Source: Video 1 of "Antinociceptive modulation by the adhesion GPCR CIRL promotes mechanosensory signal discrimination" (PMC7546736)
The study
The authors ask whether CIRL, a receptor already studied in touch-sensitive neurons of Drosophila larvae, also has a role in nociceptors, the neurons that respond to harsh touch. They use behaviour tests, optogenetics and calcium imaging in larvae, and also examine rat sensory neurons.

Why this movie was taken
It illustrates the behaviour scored in the mechanical nociception test. In that test, a wandering third-instar larva in a Sylgard-covered Petri dish receives one rapid poke with a 40 mN von Frey filament (fishing line, 0.22 mm diameter) on the dorsal side of the mid-abdomen (about A4–A6). The movie appears to show this test, but its caption does not give the stimulus or genotype. It is a single view of a whole pale larva on a dark background, with no fluorescent marker described. A text title is overlaid at the start. No scale bar or clock is visible in the supplied frames, and the frame interval and playback speed are not stated.

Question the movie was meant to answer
How does a larva move before, during and after a harsh mechanical stimulus?

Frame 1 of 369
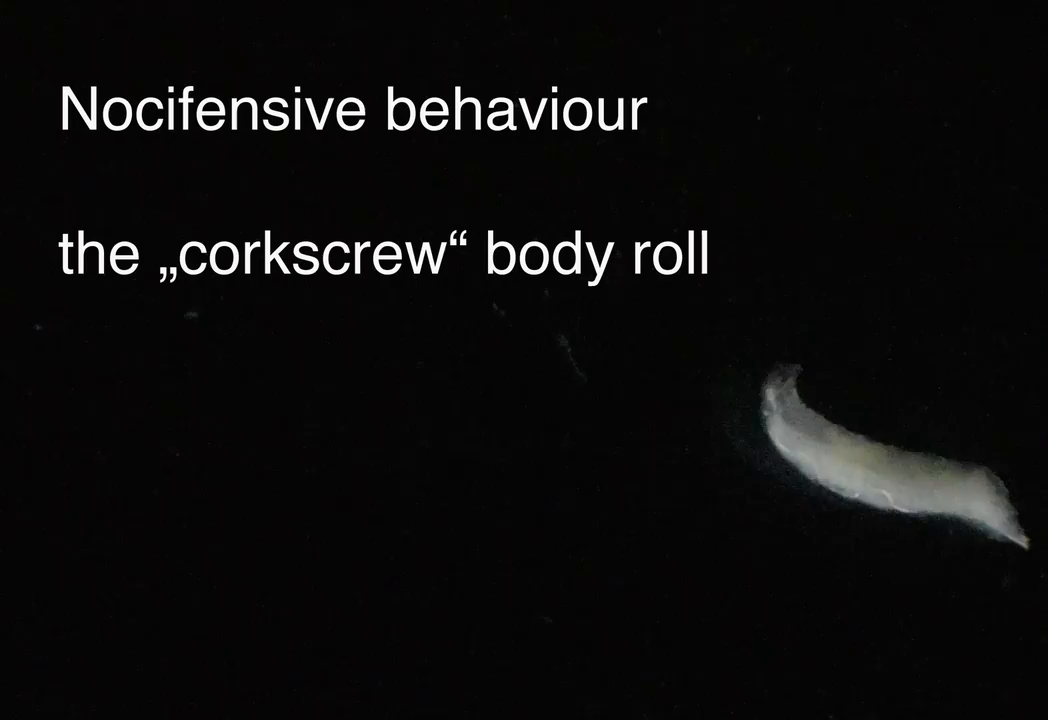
The animal is a wandering third-instar Drosophila larva, a soft, fluid-filled tube whose segmental muscles pull on a flexible cuticle. In ordinary crawling, motor circuits in the ventral nerve cord pass waves of contraction from segment to segment, and asymmetric contraction of anterior segments bends the head to steer. Beneath the epidermis, chordotonal organs sense gentle touch and vibration, while class IV dendritic arborization neurons tile the body wall with branched endings that detect harsh touch. From other work, strong class IV activation, acting through central interneurons, replaces crawling with a corkscrew roll about the long axis, an escape known to help dislodge parasitoid wasps. The study asks whether CIRL adjusts how readily these nociceptors respond to force; this movie can show only the behavioural output.

Here the larva appears to be in its pre-stimulus state: no filament touches it and its body lies extended, without the tight C-shaped bend that typically accompanies rolling. One translucent end is curved sideways, probably the head in a steering or exploratory bend, while the opposite end narrows to a faintly brownish tip, probably the posterior spiracles. That polarity is provisional, and a single frame cannot show whether the larva is crawling or paused.

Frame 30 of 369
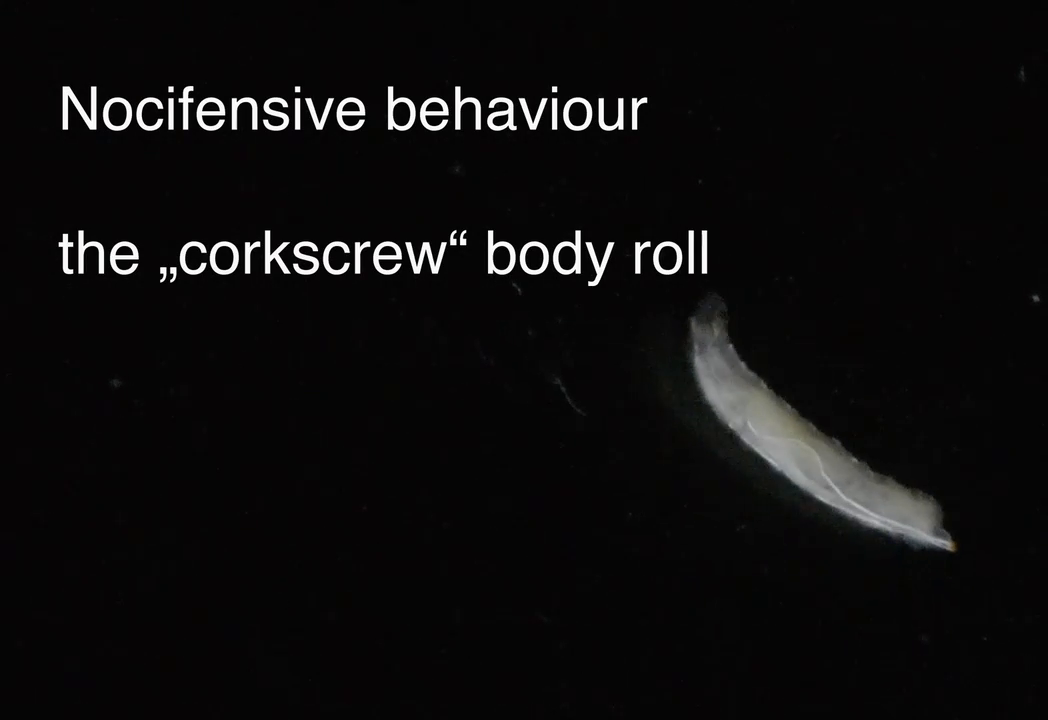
The larva probably makes a partial roll. It first deepens its anterior bend as the tail swings toward the same side, then straightens and edges forward. In the last third the whole body shifts sideways by nearly one body width, almost at right angles to its long axis, which a peristaltic crawling wave would not do. During this shift the air-filled trunk of a main trachea, which had lain along one flank, comes further onto the upper face, as expected if the body rotates in the direction it travels. The turn is only partial, and the body ends in a shallow curve. The large drift before this came mostly from the dish or camera moving, but the view is steady by the time of the sideways shift. In other work, rolling recruits muscles around the circumference in sequence, near-synchronously across segments, and most strongly in the inner curve of the bend (PMC13615696).

The tracheae converge on the brownish tip, supporting the posterior identification. They also show the larva was already tilted onto its side at the start, so my "pre-stimulus" reading is doubtful: no filament is visible, and any poke may have preceded the clip.

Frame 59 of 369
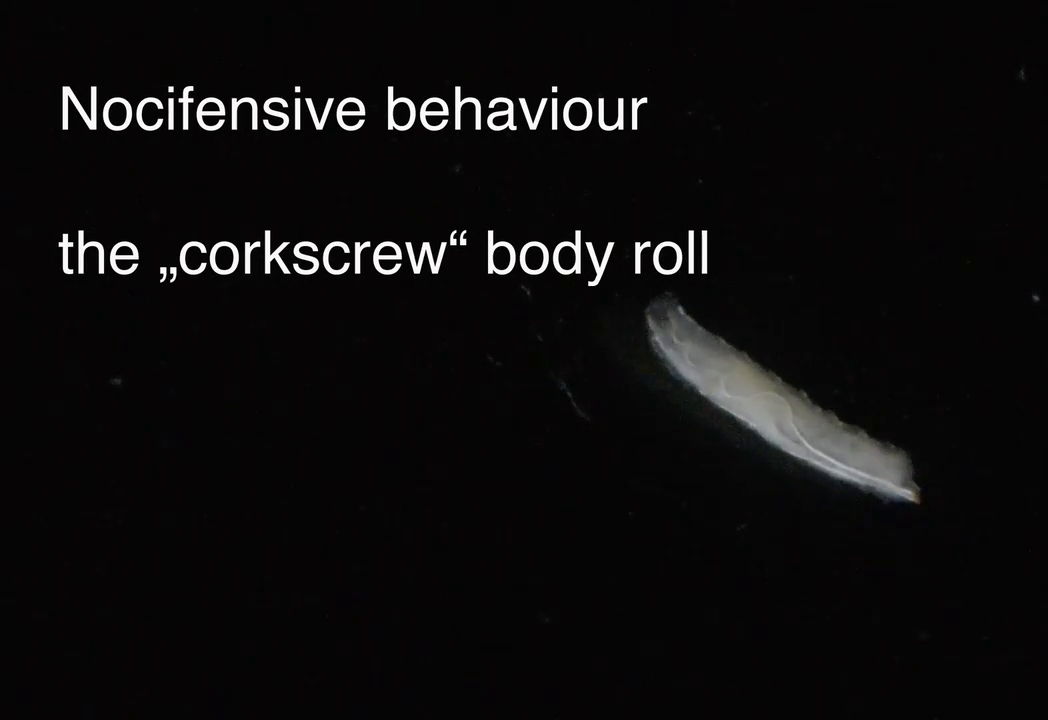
The larva does not complete a roll here. It makes a small forward advance, probably a crawl-like stride, and then reorients. Its spiracle-bearing tail is drawn toward the head while the head hardly advances, so the body shortens slightly. In the second half the anterior bend straightens and the head swings toward the outer side of the former curve, while the tail pivots the other way. The advance runs mainly along the body axis and, if it is a stride, supports the head-tail assignment. Peristalsis in larvae likewise begins by moving the tail, although I cannot resolve a segmental wave here.

The same tracheal trunk stays on the visible side, shifting only modestly further onto the upper face by the end. That excludes a visible full turn and weakens my earlier claim that rolling had begun: the sideways shift may have been a tilt or repositioning. With no filament in view, these movements cannot be assigned to nociceptor activation.

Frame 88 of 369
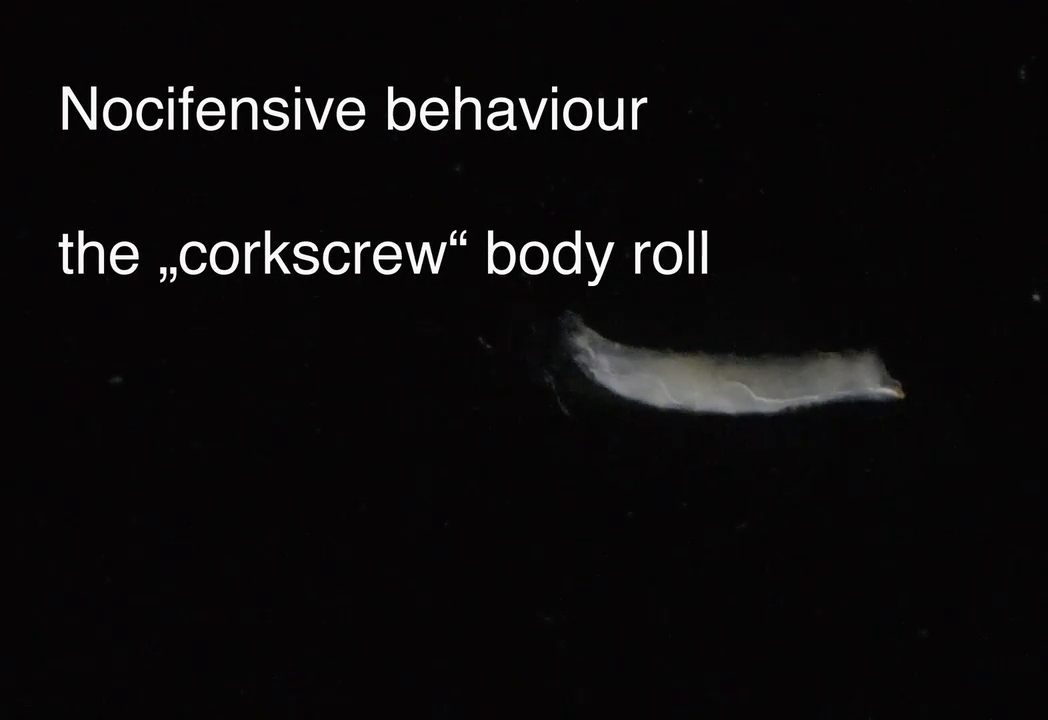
The larva turns its whole body but still does not roll. It first reaches its head outward, lengthening slightly, then holds the head roughly in place while its tail sweeps sideways, bringing the body to a new heading. This takes it through a shallow S-shape, with head and tail curved opposite ways, until the head bends back and the body forms an open C. Probably, unequal left-right contraction of the body-wall muscles drives these bends, with fluid pressure helping to extend the head.

The tracheal trunk shows only a rocking tilt: more flank appears beneath it mid-interval, then it returns toward that edge by the end. A continuing roll should carry the trunk over the upper face and out of view, so this reversal further weakens my earlier suggestion that rolling had begun. The final C could be steering or the bend that, in other work, precedes rolling. No filament is visible, so its trigger remains unknown.

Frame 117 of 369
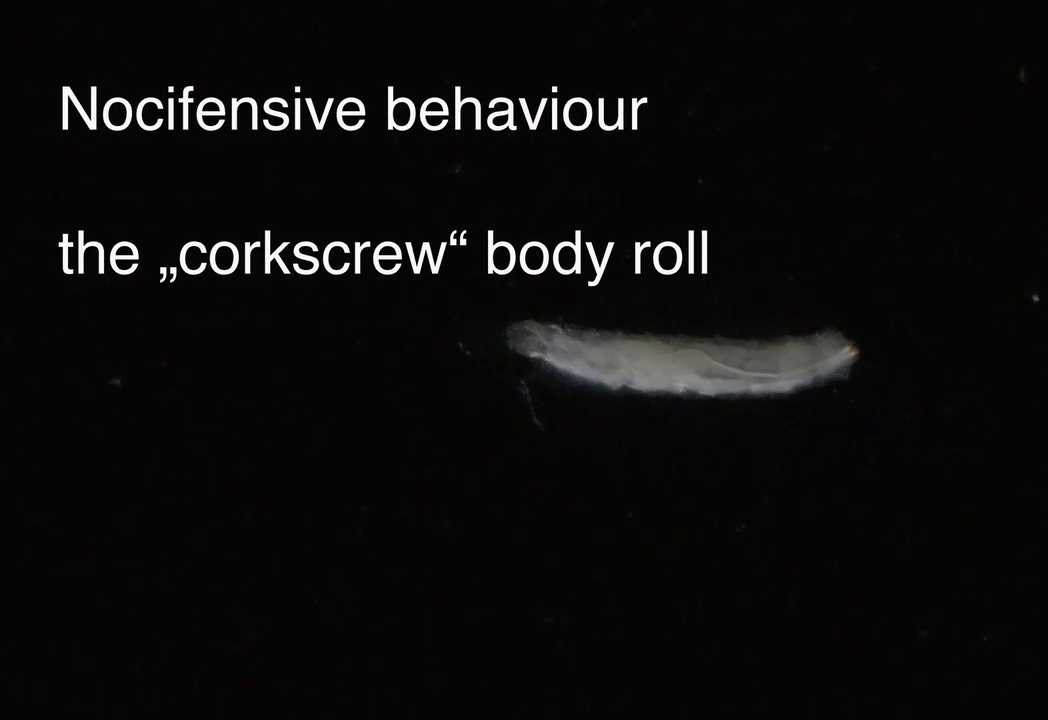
The larva couples a partial rotation to a forward stride, but completes no roll. Its open C first deepens as the tail is drawn toward a nearly stationary head. The body then quickly straightens, and its middle shifts toward the former concave side while the tracheal trunk moves up from the flank edge onto the upper face. Sideways travel and rotation in the same direction fit a brief rolling movement better than bending alone.

The rotation then stalls: the trunk stays on the upper face with only slight rocking. Meanwhile the tail holds its place and the head reaches forward, lengthening the body. This tail-first, head-later order matches a crawling stride and supports the polarity. Probably, posterior muscles shorten first, then internal fluid pressure helps extend the front.

The preceding C may thus have been an incomplete rolling attempt, or simply a bend combined with a tilt. No poke is visible, so nociceptor involvement remains unproven.

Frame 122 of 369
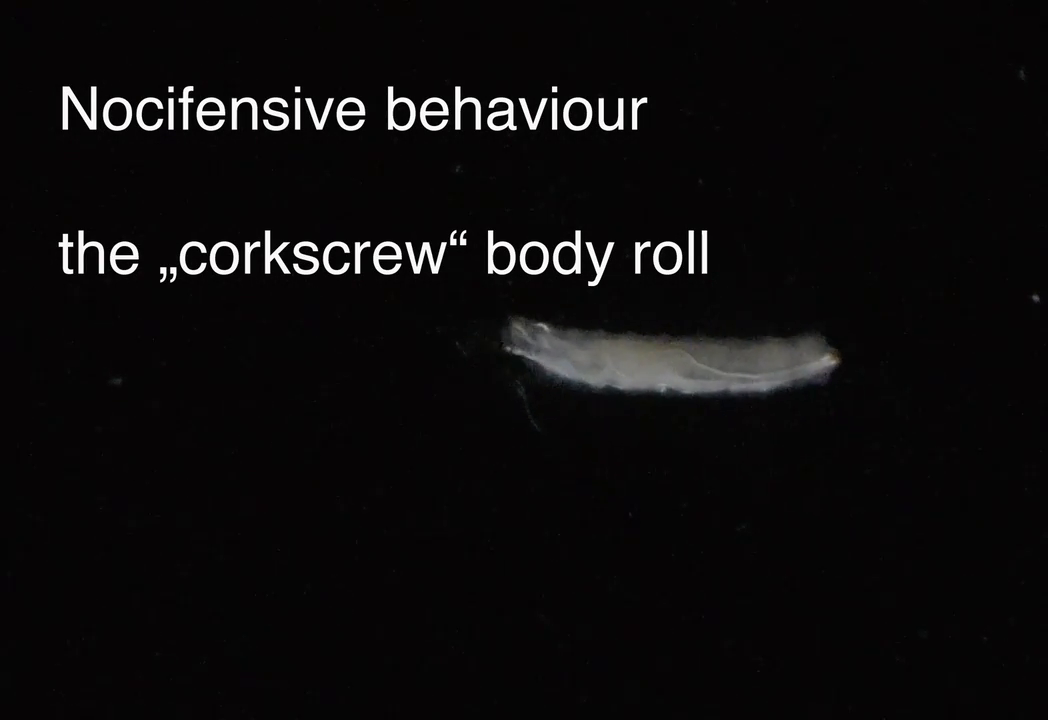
The larva starts what is probably another forward crawling stride, and it does not roll. After a brief near-pause, its spiracle-bearing tail is pulled toward the head at a growing pace, while the head barely advances, so the body shortens slightly. The bend in the tracheal trunk at mid-body also moves forward, but less than the tail, which places much of the shortening in the posterior segments. This fits the opening of a peristaltic cycle: posterior muscles probably contract first, while friction, and perhaps the mouth hooks, keep the front anchored. In other work, the gut also slides forward with the tail at this stage, but I cannot resolve that here.

The tracheal trunk stays on the upper face, so rotation has not resumed. At the head, a small pointed tip becomes clearer at the end, possibly a mouthpart or a fold of the anterior segments as the head starts to shift. No filament touches the body, so this looks like ordinary locomotion rather than nocifensive escape.

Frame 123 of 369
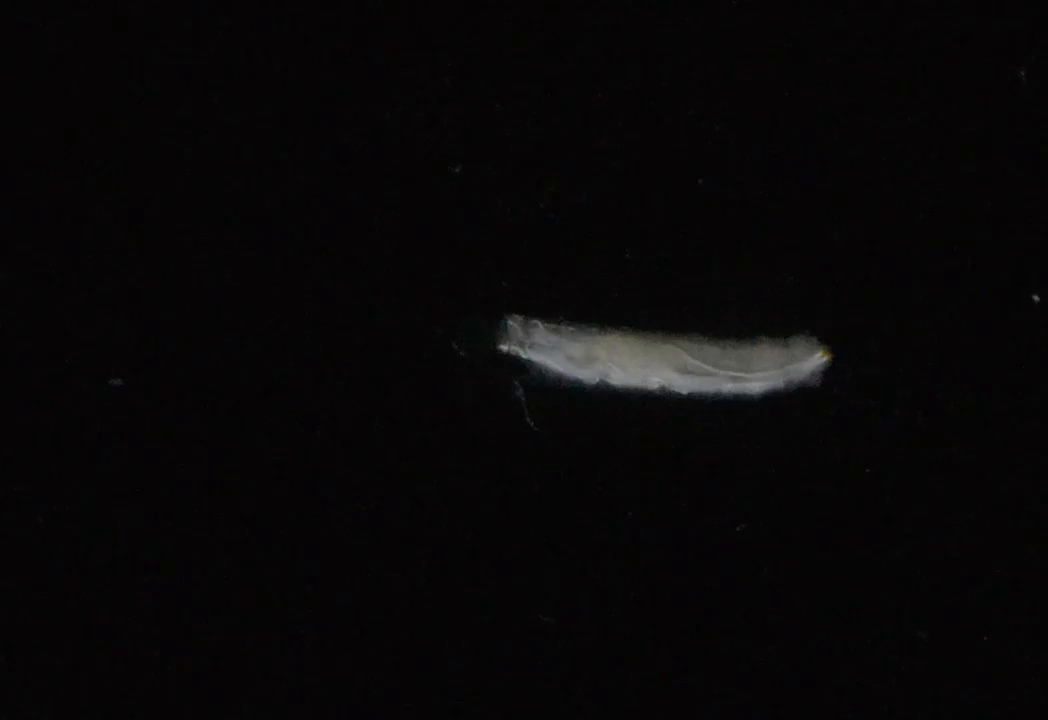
The larva continues the same forward stride, and its head now joins in. The spiracle-bearing tail moves forward again, and the head advances almost as far, so the body hardly shortens further; in the previous interval the tail moved while the head stayed nearly still. This fits the progression of a crawling cycle, in which movement begun by the posterior segments is followed by extension at the front, probably as the muscle contraction travels forward and internal fluid pushes the anterior segments out. One frame step is too brief to show the wave itself.

The tracheal trunk keeps its place on the upper face, so the larva does not rotate, and no C-bend forms. The title naming the corkscrew roll disappears here, but that is editing: posture carries over smoothly and no filament is visible. The larva is still crawling, with no visible sign yet of a nociceptive escape.

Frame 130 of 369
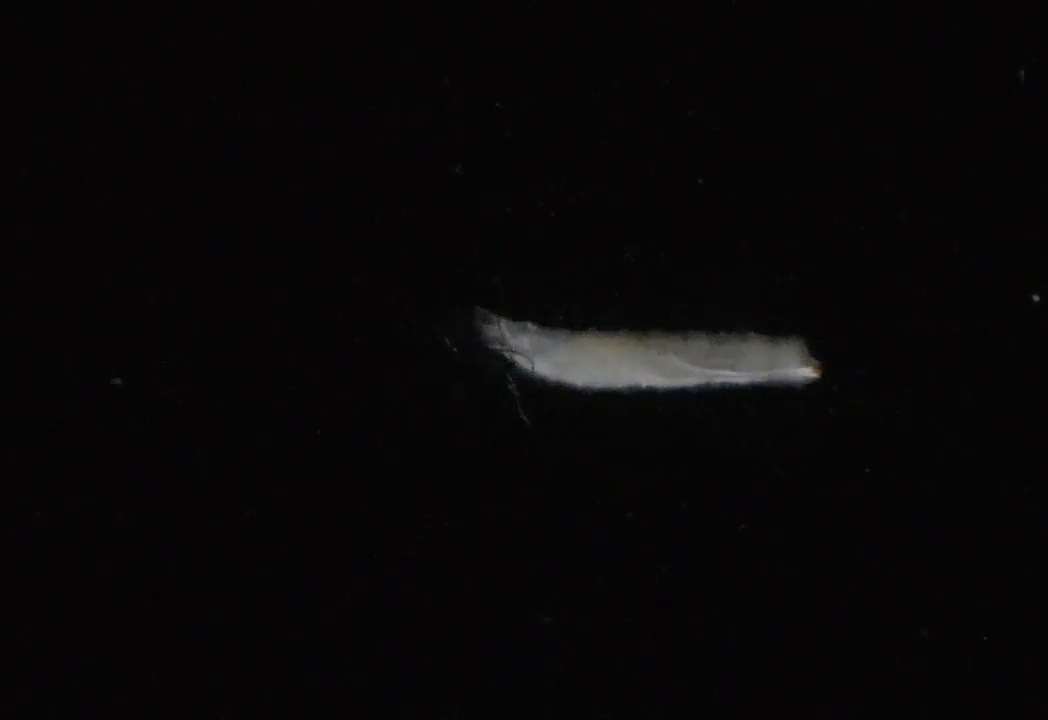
The larva first finishes its stride, then abruptly twists about its long axis, possibly the start of a roll. Early on, the head pushes well forward while the tail advances less, so the body lengthens, as expected when the peristaltic wave reaches the front and internal fluid extends the anterior segments. A near-pause follows.

In the last frame step, the rear tracheal trunk swings from the upper face to the flank edge, the folds along that flank smooth out, and the tail loses its curve as the head tilts the other way. The spiracles stay almost in place, so rotation explains the trunk's shift better than crawling. Its direction is opposite to the earlier partial rotation. Probably, body-wall muscles now contract unequally around the circumference, as in rolling.

Such suddenness fits a response to touch, but no filament is resolved, and spontaneous tilting remains possible. The turn is partial, with no full C-bend.

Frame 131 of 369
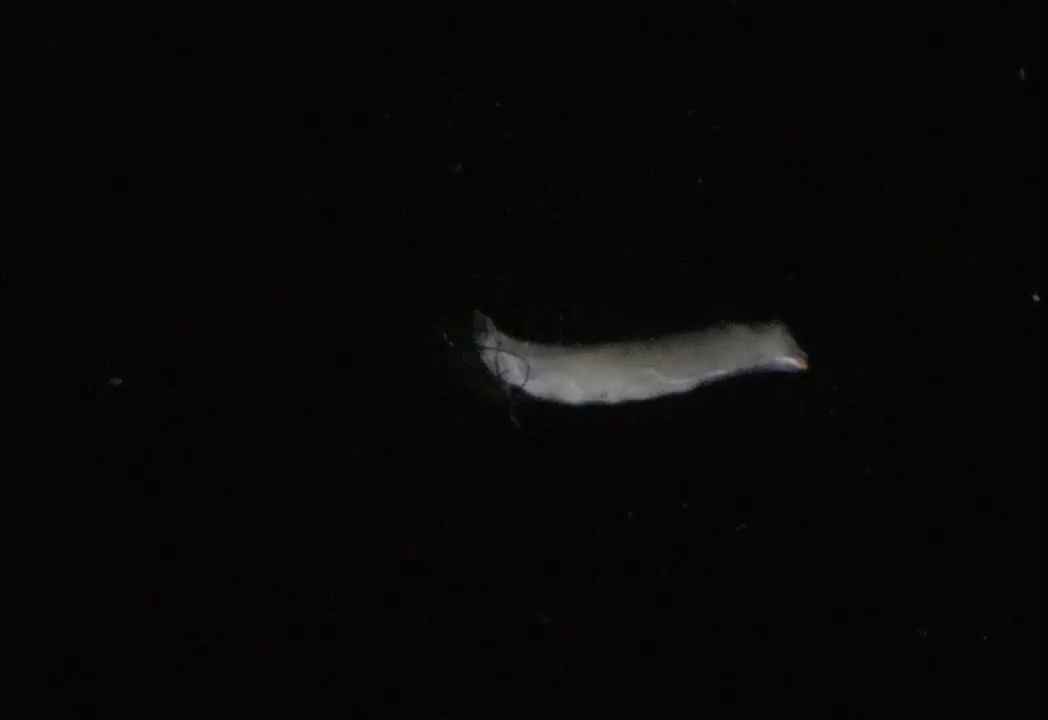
The larva now bends into a shallow C, and this strengthens the case that the twist in the last note begins an escape response, though it is still not a roll. The middle of the body bows toward the flank carrying the tracheal trunk, while the tail swings slightly the other way and is pulled headward. The head keeps its tilt, so both ends now point to the same side. Probably, muscles on the concave side shorten across many segments together; a crawling wave would shorten segments in turn, without such a bend.

The rear trunk lies even closer to the flank edge, so the earlier rotation persists or advances slightly, and the mid-body moves in the direction that this rotation would carry it. In other work, such a C-bend often precedes rolling, but a sharp turn could begin similarly. The thin looped strand at the head looks too fine to be the filament, so the trigger remains unseen.

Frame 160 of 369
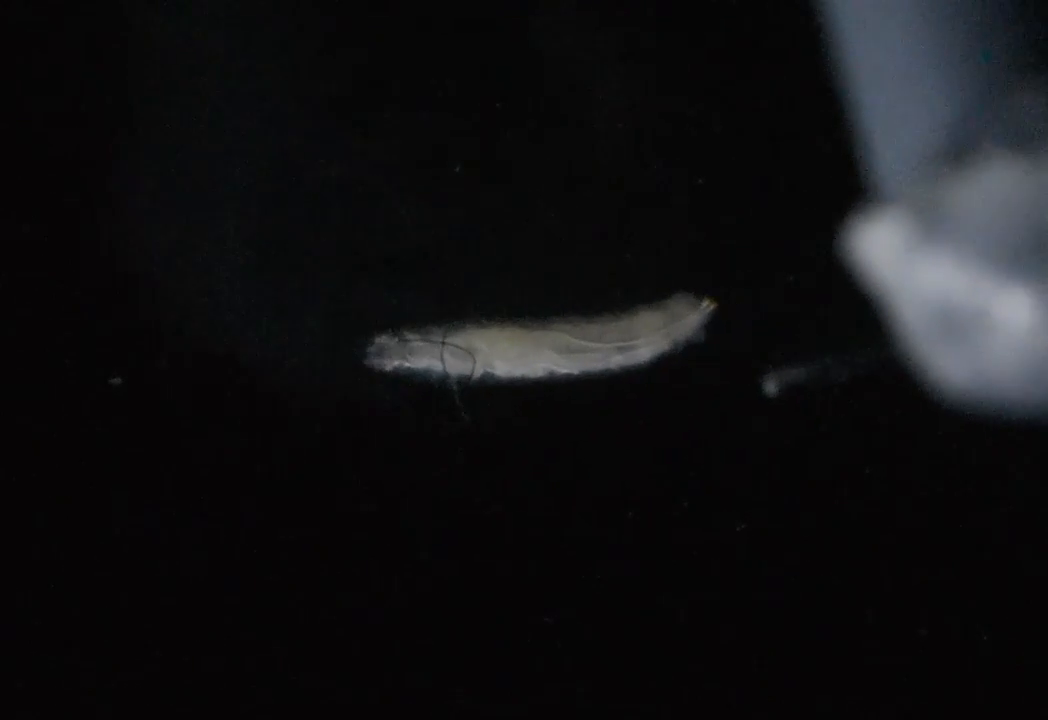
The larva undoes its twist and returns to crawling, so this was not the start of an escape roll. The C-bend deepens briefly, then opens as the rear tracheal trunk moves from the flank edge back onto the upper face and both spiracle tips come into view. The larva has thus turned its back more upward, probably by evening out muscle tension around the body. Over the same period the tail is drawn headward and shortens the body; the head then reaches forward past the looped strand, and late on the tail advances again, as in successive strides.

The filament on its holder first appears at frame 149, after the bend has relaxed, which argues against my earlier reading of the twist as a response to touch. Its blurred tip enters ahead of the head, sweeps along one side toward the tail, passes close to or over the spiracles without a resolved contact, and ends up free behind the larva. With no recoil, new C-bend or roll, the nociceptive circuit shows no sign of driving escape yet.

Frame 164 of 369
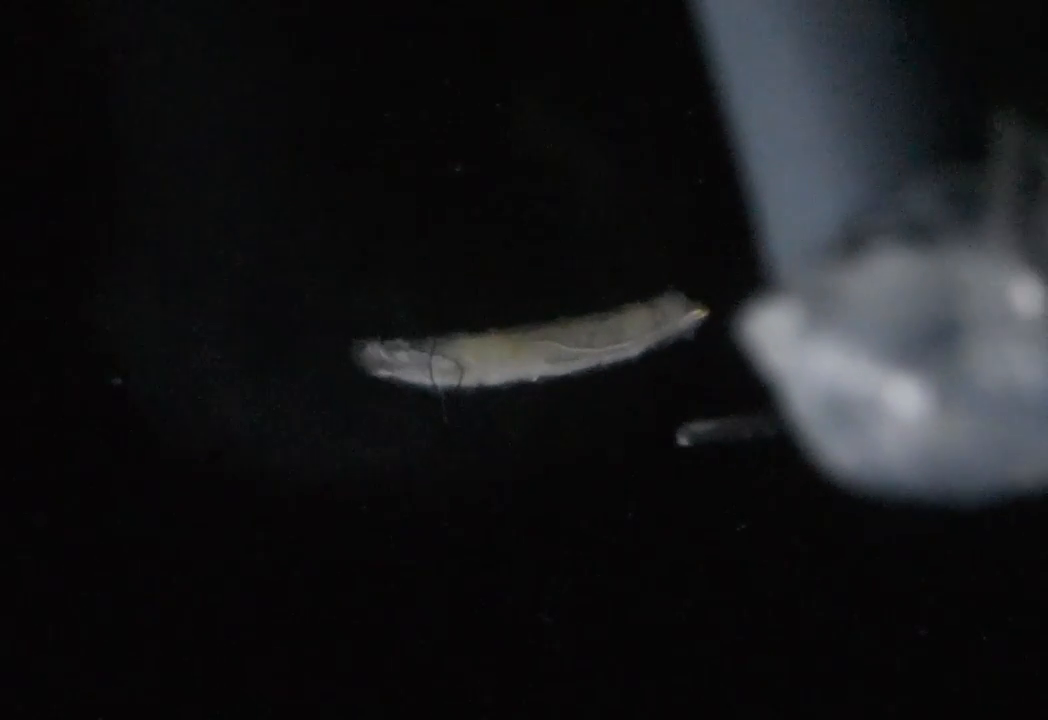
The larva keeps crawling while the filament closes in, so this is still pre-contact behaviour. Its head reaches forward first while the spiracle-bearing tail stays almost in place, lengthening the body slightly. The tail then moves headward in the last step while the head stops advancing. That order fits the end of one peristaltic stride overlapping the start of the next: internal fluid probably extends the front, then posterior muscles shorten to bring up the rear. The strand shifts forward with the anterior body, so the larva is probably carrying or dragging it.

The filament tip moves alongside the tail but a clear gap remains. The class IV nociceptors should therefore not yet be loaded by it, since harsh-touch transduction needs the body wall to be deformed. Consistent with this, the tracheal trunk stays on the upper face, and the larva shows neither a tightening C-bend nor a roll.

